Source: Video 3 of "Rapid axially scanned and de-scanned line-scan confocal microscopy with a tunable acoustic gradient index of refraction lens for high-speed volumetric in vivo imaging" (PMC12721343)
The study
The authors add a fast focus-sweeping (TAG) lens to a line-scan confocal fluorescence microscope, so that each camera frame collects light from a range of depths, and test it on beads, cleared brain slices, cultured heart cells and living mouse brain.

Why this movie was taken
It is the in vivo blood vessel recording. A C57BL/6 mouse, anaesthetised with Zoletil/Xylazine, is imaged through a cranial window over the cortex. Single grayscale panel; brightness is fluorescence excited at 473 nm. The text does not name the dye. Each frame is a projection through about 100 µm of depth, so vessels at different depths overlap and depth cannot be read directly. The camera ran at 200 Hz; the file has 111 frames. The printed "0.5x" probably means half-speed playback, but this is not explained, and the real time between the file's frames is uncertain. Field about 450 × 450 µm; scale bar 50 µm.

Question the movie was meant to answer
What can be seen of blood flow in the individual vessels of this field, and how does it compare between vessels and over time?

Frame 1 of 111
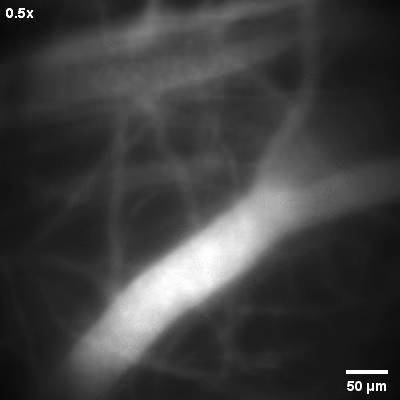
This is the blood supply of the mouse cortex: broad vessels, probably pial ones on the brain surface, connecting with finer vessels that exchange oxygen and nutrients with the tissue. Arterioles deliver blood, capillaries pass red cells nearly in single file, and venules collect it into surface veins. The dye is unnamed, but the filled lumens suggest a plasma label; such dyes are normally excluded from red cells, which then pass as dark gaps. The recording asks whether those moving shadows reveal flow direction and speed, and how flow differs between vessels.

At the start, the vessels are filled and continuous, with no obvious leakage. A trunk about 70 µm wide joins two narrower vessels at a Y-shaped junction. That form and calibre suggest a vein collecting tributaries, but only flow toward the trunk would support this; an artery would send blood the other way. Another broad, dimmer vessel crosses above, its lumen faintly grainy, perhaps from packed red cells. Thin vessels, the clearest about 15 µm wide in this blurred projection, run between and beneath the large ones, though apparent crossings in this depth projection need not be connections. The trunk's brightness probably reflects its thick dye column and position in the focal range, not faster flow. One frame cannot show movement.

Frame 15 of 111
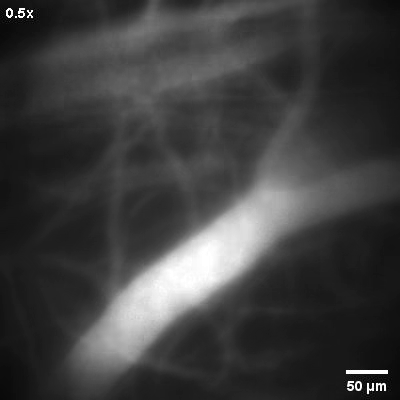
Blood is moving, and the thinner and dimmer vessels show it best. In a thin vessel that climbs to the lower margin of the broad upper vessel, a brighter stretch advances about 70 µm over these frames, close to 5 µm per frame (1 mm/s if each frame is one 5 ms exposure). It is probably plasma with few red cells, since such a stretch holds more dye. Other work puts superficial cortical capillaries in this range, with a median of 1.4 mm/s [PMC9191662].

The grain of the broad upper vessel drifts along its length at about 6 µm per frame, toward the end farther from the Y-junction, and slows slightly by frame 12. Faint bright and dark stretches in the curved thin vessel beside the trunk also move toward the upper vessel, at about 5 to 6 µm per frame. Moving red-cell and plasma stretches explain all three patterns.

In the trunk, the bright core and calibre hold still, so dye depth and optics probably set the core; the faint changing texture gives no reliable direction yet.

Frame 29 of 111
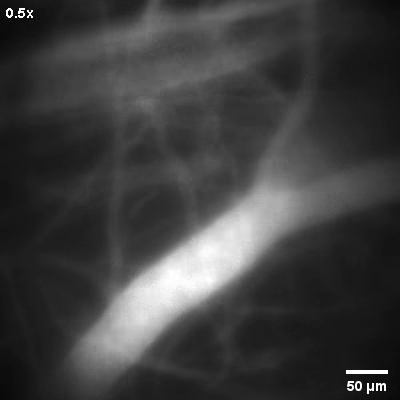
Blood now shows its direction in the trunk: a faint texture passes over the fixed bright core, away from the Y-junction, at roughly 25 to 30 µm per frame (about 5 to 6 mm/s if each frame is 5 ms). In the slender tributary, a similar texture runs toward the junction at about 22 µm per frame. Blood that converges from a tributary into a wider trunk is flowing as it does in a vein, so that identity gains its first direct support. The trunk's pattern changes almost completely within two frames, which explains why no patch can be followed by eye.

The bright, probably plasma-rich stretch in the thin vessel reaches the lower margin of the broad upper vessel and fades there by about frame 29. Blood in that broad vessel speeds up to nearly 8 µm per frame around frame 22, then slows toward 6, and the curved thin vessel beside the trunk does the same. A shared rise and fall suggests a pressure pulse, though one cycle cannot prove it. Calibres hold.

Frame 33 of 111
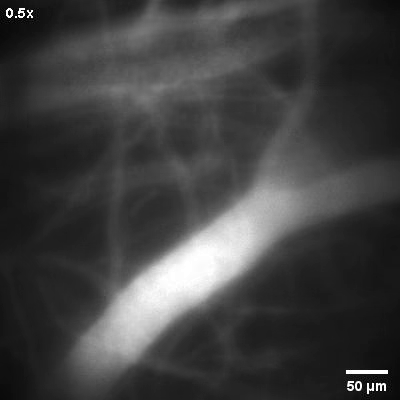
Blood keeps flowing through this step at an ordinary pace: the grain of the broad upper vessel drifts at about 5 to 6 µm per frame away from the Y-junction side, its slower phase after the faster run near frame 22. The curved thin vessel beside the trunk slows with it, as expected if one pressure pulse drives both.

The bright streak along the upper vessel's lower margin is not a stream of plasma. It belongs to a straight band, about 15% brighter than before, that crosses the whole field, including tissue without large vessels, so it is a momentary scan or illumination fault.

In the trunk the bright patches blend into a smoother core, but that core stays in place and the faint texture still moves away from the Y-junction. The smoother look therefore does not mean that red cells have become better mixed or that flow has changed.

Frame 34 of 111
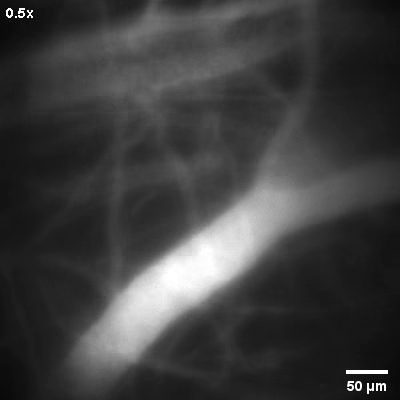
Blood flow probably has not changed in this single frame. The bright streak at the lower margin of the broad upper vessel is gone, and a straight band beside it is now about 8% dimmer than usual across the whole field. Plasma swept away by flow would have left along the vessel, whereas this band ignores vessel walls, so a scan or illumination fault that lasted one frame explains the streak and its loss.

In the trunk, the core looks patchy again while its calibre holds. Its red cells need not have been mixed and separated: nearly all of that mottle is fixed, and only a faint texture on top of it moves with the blood. The thin vessels keep their course and calibre.

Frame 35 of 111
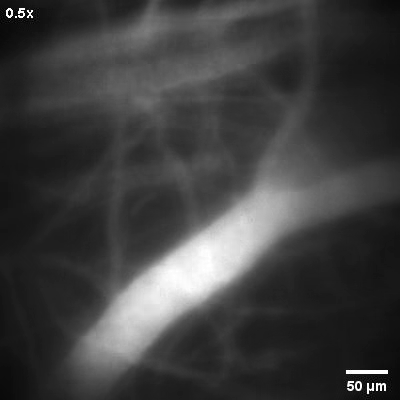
Blood flow continues without a visible change in direction or calibre. The faint streak that returns along the lower margin of the broad upper vessel is again part of a straight line, a few per cent brighter, running well beyond the vessel. It reflects the scan or illumination, not a small vessel or a plasma stream. The bright spot where thin vessels meet that margin is different: it keeps its place from frame to frame, as a real crossing or junction should.

In the trunk, the brightest mid-lumen patches stay in place because dye depth and optics set them. Blood moves underneath this fixed pattern: over the last few frames the faint texture has shifted away from the Y-junction by about 24 µm per frame, or nearly 5 mm/s if the frames are 5 ms apart. Calibres hold, so nothing suggests a change in vessel tone.

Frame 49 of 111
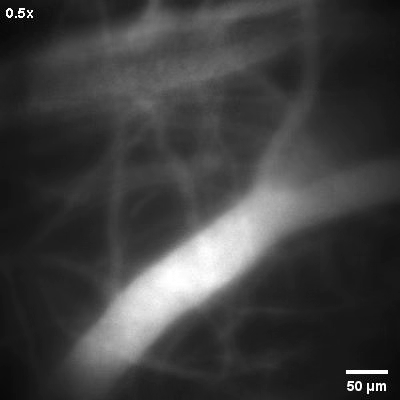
Blood flow rises and falls again while the vessels keep their calibre. The grain of the broad upper vessel speeds up to about 7 µm per frame near frame 44 and slows to below 6 by frame 49; the curved thin vessel beside the trunk slows too, from about 5 to 4 µm per frame. Both keep their direction, the curved vessel carrying blood away from the trunk's side and toward the upper vessel. Their shared timing, about 22 frames after the previous fast phase, strengthens the case for a pulse.

In the trunk, the bright patches remain fixed while a faint texture travels away from the Y-junction at about 20 µm per frame. In the broader right-hand tributary, a weak pattern moves toward the junction at a similar pace. That convergence fits a vein collecting its branches. No widening accompanies the faster phase, so the pulse shows in the motion of blood, not in a visible stretching of the wall.

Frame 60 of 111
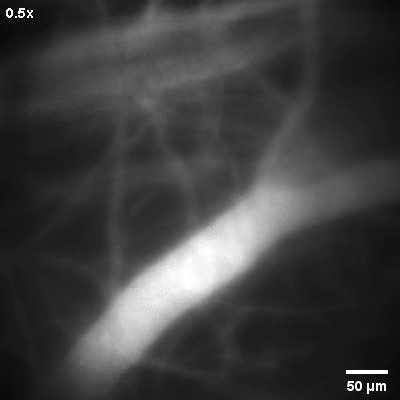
Blood passes through another slow phase: near frame 53 the grain of the broad upper vessel advances only about 5 µm per frame and the curved thin vessel about 3, before both recover. Direction and calibre hold in both.

The long thin vessel between the upper vessel and the trunk carries faster blood. Its pattern runs toward the trunk at about 16 µm per frame (3 mm/s if each frame is 5 ms), several times faster than the curved vessel running nearby in the opposite sense. Neighbouring vessels of similar width can therefore differ in both direction and speed, as they may when they lie at different places in the network or at different depths.

The broad upper vessel still shows two pale lengthwise bands. Both drift the same way, so they could be streams within one vein or two neighbouring vessels with parallel flow. In the trunk, the bright zone stays put while the faint texture keeps moving away from the Y-junction.

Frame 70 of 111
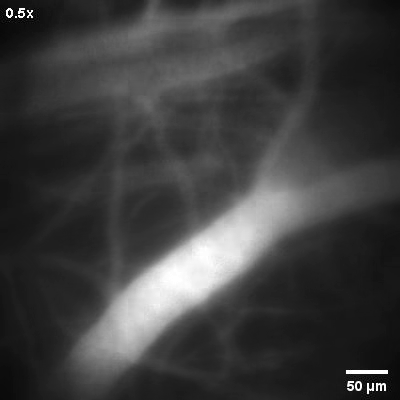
Blood flow is pulsing. The broad upper vessel reaches another fast phase near frame 67, at about 8 µm per frame, and the curved thin vessel quickens with it to about 5. Fast phases near frames 22, 44 and 67 make a regular rhythm of about 22 frames, shared by two vessels that do not overlap in this view. The heartbeat is the likeliest source. In other work, anaesthesia made flow in mouse cortical venules strongly pulsatile [PMC9191662].

The timing also tests the clock. If frames are 5 ms apart, the rhythm is about 530 beats per minute, yet mice under ketamine and xylazine averaged about 250 [PMC10390160]. A frame interval nearer 10 ms would fit that rate better and would halve every speed given in mm/s; breathing is a less likely alternative.

In the trunk, the bright patches stay fixed while faint texture moves away from the Y-junction. No thin vessel looks stalled, and calibres hold despite the pulse.

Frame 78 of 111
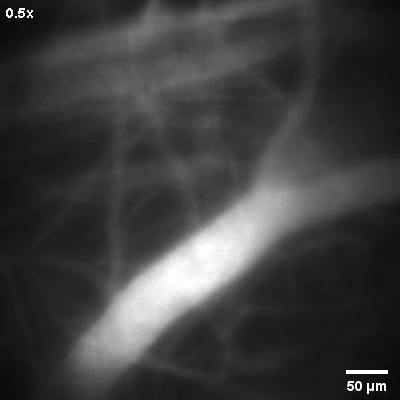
A bright stretch of blood enters the field along a thin curved vessel beneath the right-hand tributary. It appears at the far end around frame 73 and runs toward the trunk at about 14 µm per frame (2.8 mm/s at 5 ms per frame), lighting the vessel as it comes. The vessel therefore seems to emerge because brighter blood is passing through it, not because the cortex has shifted in depth. Plasma with few red cells is the likeliest content, since it would carry more dye; a labelled cell is less likely in so long a stretch, several tens of micrometres.

A second bright stretch, in a thin vessel between the trunk and the broad upper vessel, moves away from the Y-junction side toward the fixed bright spot at the upper vessel's margin, at about 6 µm per frame. Meanwhile the upper and curved vessels are in a slow phase, near 3 to 4 µm per frame at frame 75. Red-cell content thus varies from one thin vessel to the next as blood moves. Calibres hold, so nothing suggests capillary opening.

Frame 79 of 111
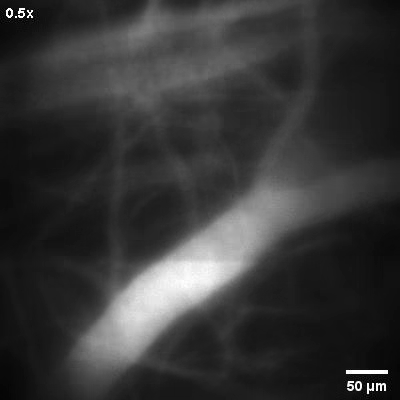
Blood has probably not changed in the trunk, although its half nearest the Y-junction has suddenly dimmed. The dimmer stretch ends at a straight edge that cuts obliquely across the lumen, whereas diluted plasma or a crowd of red cells should form a curved or ragged front shaped by flow. The same loss, about a quarter of the signal, covers both tributaries, the thin vessels and the tissue between them, and begins just below the broad upper vessel, which keeps its brightness. Blood in the trunk moves about 25 µm per frame, far too little to sweep this length in one step. A fault in illumination or depth sampling partway through the line scan is likelier.

Beneath the right-hand tributary, the bright stretch has moved closer to the trunk since the last frame. Because that motion continues through the dimming, it is separate from the fault and reports blood flow. The trunk's walls run unbroken across the edge, so there is no constriction.

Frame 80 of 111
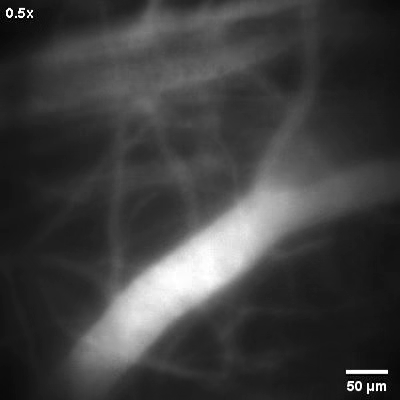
The dye-filled blood column in the trunk was probably unchanged throughout: the half nearest the Y-junction regains its brightness in one frame, and the straight edge across the lumen vanishes. Both tributaries, the thin vessels and the tissue brighten together with it, with no front travelling in from either branch or back up from the trunk. A brief fault in illumination or depth sampling explains both steps. The walls and calibre match those before the dimming, so vessel tone did not change.

Beneath the right-hand tributary, the bright, probably plasma-rich stretch has nearly reached the trunk's edge, and the far part of that vessel is already darker behind it. Brightening ahead and darkening behind are what a passing stretch of blood should leave. Between the trunk and the broad upper vessel, the second bright stretch also keeps moving toward the spot at the upper vessel's margin. Flow in these thin vessels was therefore uninterrupted.

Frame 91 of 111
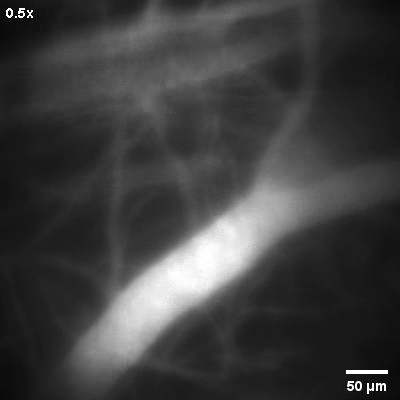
The bright stretch of blood reaches a fork at the trunk's edge around frames 83 to 85 and divides. One part crosses obliquely behind or in front of the trunk at about 14 µm per frame, as fast as it arrived, and comes out on the other side by frame 91. The other turns along the trunk's flank, away from the Y-junction, at about 6 µm per frame. A single cell could not divide this way, so plasma with few red cells is the likely content. The parent vessel darkens because the stretch has left it, not because it has slipped out of focus.

A fork that divides flow belongs on the supply side of a capillary bed, and this thin vessel passes the trunk without emptying into it. Other work found that the two outflow speeds at such forks tend to be similar [PMC6750893]; here they differ about twofold, although a tilted branch would look slower in projection.

The second bright stretch reaches the spot at the upper vessel's margin, with a darker, probably red-cell-rich stretch behind it. The broad and curved vessels enter another fast phase near frame 90. Calibres hold.

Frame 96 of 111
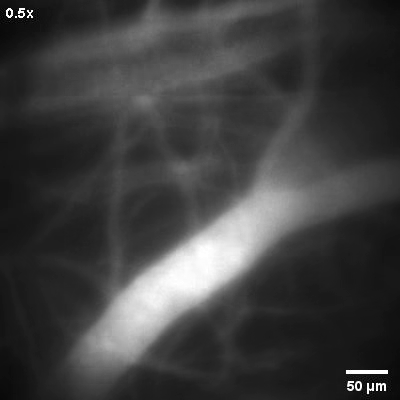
The faster part of the divided bright stretch leaves the trunk's far side and runs up a thin vessel until, at frame 96, it lies on the branch point between the trunk and the broad upper vessel. That branch point brightens because brighter blood has arrived there, so a change of focus is not needed. The slower part is still creeping along the trunk's opposite flank, at about 5 µm per frame. Blood that shared one vessel a few frames ago is thus reaching two quite separate pieces of cortex at different times.

The spot at the upper vessel's margin brightens for another reason. A straight bright line crosses the whole field through it at frame 96, as a brief scan or illumination fault would. Speeds in the broad upper vessel and the curved thin vessel fall again after their fast phase near frame 90, in time with each other. In the trunk, the bright zone stays fixed while faint texture moves away from the Y-junction.

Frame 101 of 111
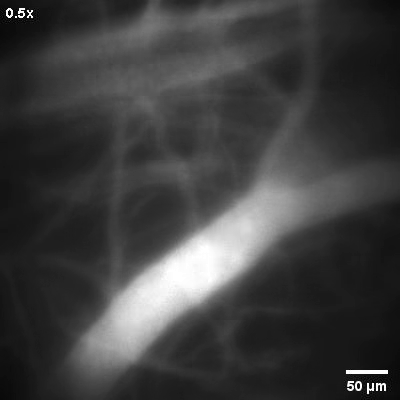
The bright stretch of blood turns the corner at the branch point and enters the crossbar, moving away from the Y-junction side at about 8 µm per frame. The branch-point spot gives way to a lit crossbar because the same blood has moved on. Its order of passage, from the fork by the trunk, past the trunk, to the branch point and then the crossbar, shows that these segments form one continuous path; a lit focal plane would not advance along it. The stretch slows here compared with the 14 µm per frame it had beyond the trunk, perhaps because the crossbar is wider or takes only part of the flow.

On the trunk's other flank, the slower part also advances along its branch. The broad upper vessel has slowed to about 5 µm per frame and the curved thin vessel to about 3, another shared slow phase. In the trunk, the core becomes more compact, but its fixed patches say nothing about flow; faint texture still travels away from the Y-junction. Calibres hold.

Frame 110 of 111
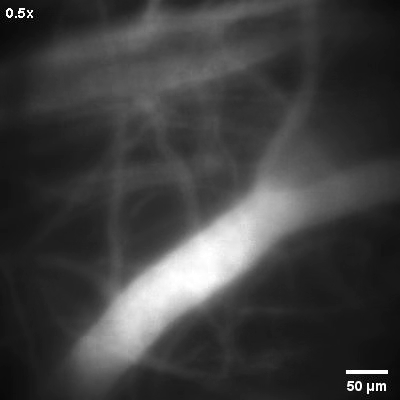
The bright stretch travels on along the crossbar at about 5 µm per frame, spreading and fading. By frame 109 it extends beyond the long thin vessel it meets on the way, so the two probably cross at different depths. Spreading is expected as faster plasma in mid-lumen runs ahead of slower plasma near the wall. Behind the stretch, the path back toward the trunk turns darker than usual, probably because blood richer in red cells follows. The crossbar fades for this reason, with no need for a change in focus.

On the trunk's other flank, the slower part reaches the end of its visible branch near frame 105 and leaves a darker wake there too. The curved thin vessel keeps carrying blood toward the upper vessel, and the upper vessel quickens again to above 7 µm per frame as the next fast phase begins.

In the trunk, the core changes outline but stays in place, while faint texture still moves away from the Y-junction. Calibres hold.

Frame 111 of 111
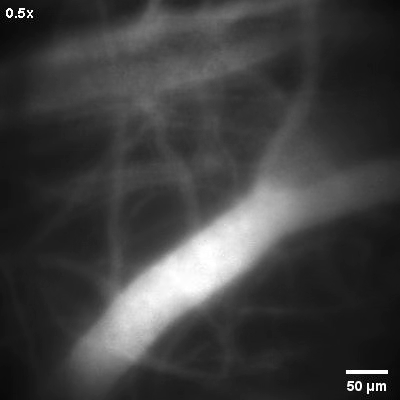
The cortical vessels end the recording filled, flowing and unchanged in calibre. The fine grain that sharpens at once across the trunk and the broad upper vessel is probably renewed video coding detail, because blood could not rearrange in both within one frame. Coding affects how crisp the grain looks; its steady drift along the upper vessel in earlier frames still reports moving blood.

By the end, the recording has given directions. Blood passes from the tributaries into the trunk and away from the Y-junction, at about 25 µm per frame, which makes the trunk a vein. It moves at about 6 µm per frame in the broad upper vessel and from about 5 to 16 in the thin vessels. Flow in the upper and curved vessels pulsed together about every 22 frames, without visible stretching of the walls. If frames are 5 ms apart, the movie lasts about 0.55 s; if the rhythm is a slowed, anaesthetised heartbeat, it lasts nearer 1.1 s. Slower changes in vessel tone would need a longer recording.

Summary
The cortex is fed and drained by branching vessels. Plasma carries dissolved substances and red cells carry oxygen, while small vessels provide most of the exchange with tissue. Here a trunk about 70 µm wide meets two narrower vessels at a Y-junction. A broad, dimmer vessel lies nearby, with thin vessels running between and beneath the large ones. A plasma dye probably fills the lumens.

All vessels stayed filled, and the trunk's calibre held within about 1%, from frame 1 to 111, about 0.55 s if frames are 5 ms apart. Blood moved throughout. Faint texture ran from the tributaries into the trunk and away from the Y-junction, so the trunk is probably a vein; its bright patches stayed fixed. Bright, probably plasma-rich stretches travelled along thin vessels. The clearest entered beneath the right-hand tributary at frame 73, divided at a fork by the trunk at 83–85, and one part passed the trunk to reach the branch point at 96 and the crossbar by 101. The bright streaks at 33 and 96 and the dimming at 79 were scan or illumination faults.

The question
The movie answers the question in good part: direction and approximate speed can be read in most of the clear vessels. Per frame, blood moved about 25 µm in the trunk, about 20 to 25 in its tributaries, 16 in the long thin vessel running toward the trunk, 14 in the vessel carrying the bright stretch, 6 in the broad upper vessel and 5 in the curved thin vessel. At 5 ms per frame these are about 5, 4 to 5, 3, 3, 1.2 and 1 mm/s. The trunk, its right-hand tributary and the long thin vessel give weaker signals, so their speeds are less certain. Over time, the upper and curved vessels sped up and slowed together, with fast phases near frames 22, 44, 67 and 90, and no visible change in calibre. Real speeds depend on the true frame interval, and projection makes vessels that tilt in depth look slower. Single red cells were not resolved, and slower changes in tone need a longer recording.

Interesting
1. The bright stretch divided unequally: one part went on at about 14 µm per frame, the other at about 6 (frames 85–91). A fork that divides flow should lie on the supply side of a capillary bed. Other work found that outflow speeds at such forks tend to be similar [PMC6750893]. Confidence in the division is high, in the twofold difference moderate, since one branch may tilt. A depth stack with line scans of all three vessels would settle it.

2. The shared rhythm of about 22 frames is probably the heartbeat; anaesthesia makes venule flow strongly pulsatile in mice [PMC9191662]. At 5 ms per frame it would be about 530 per minute, against about 250 under ketamine and xylazine [PMC10390160], so the frame interval may be nearer 10 ms, which would halve all speeds in mm/s. Confidence in the rhythm is moderate to high, in its source moderate. Recording with ECG and frame time stamps would test this.

3. Bright stretches in three thin vessels moved toward the margin of the broad upper vessel, whose blood appears to flow about half as fast along that margin as in its core. A slow vein collecting small branches would fit. Confidence is low to moderate, because projection can create false junctions and scan faults cross that margin. A depth stack would test continuity, and smooth-muscle labelling would help tell artery from vein.

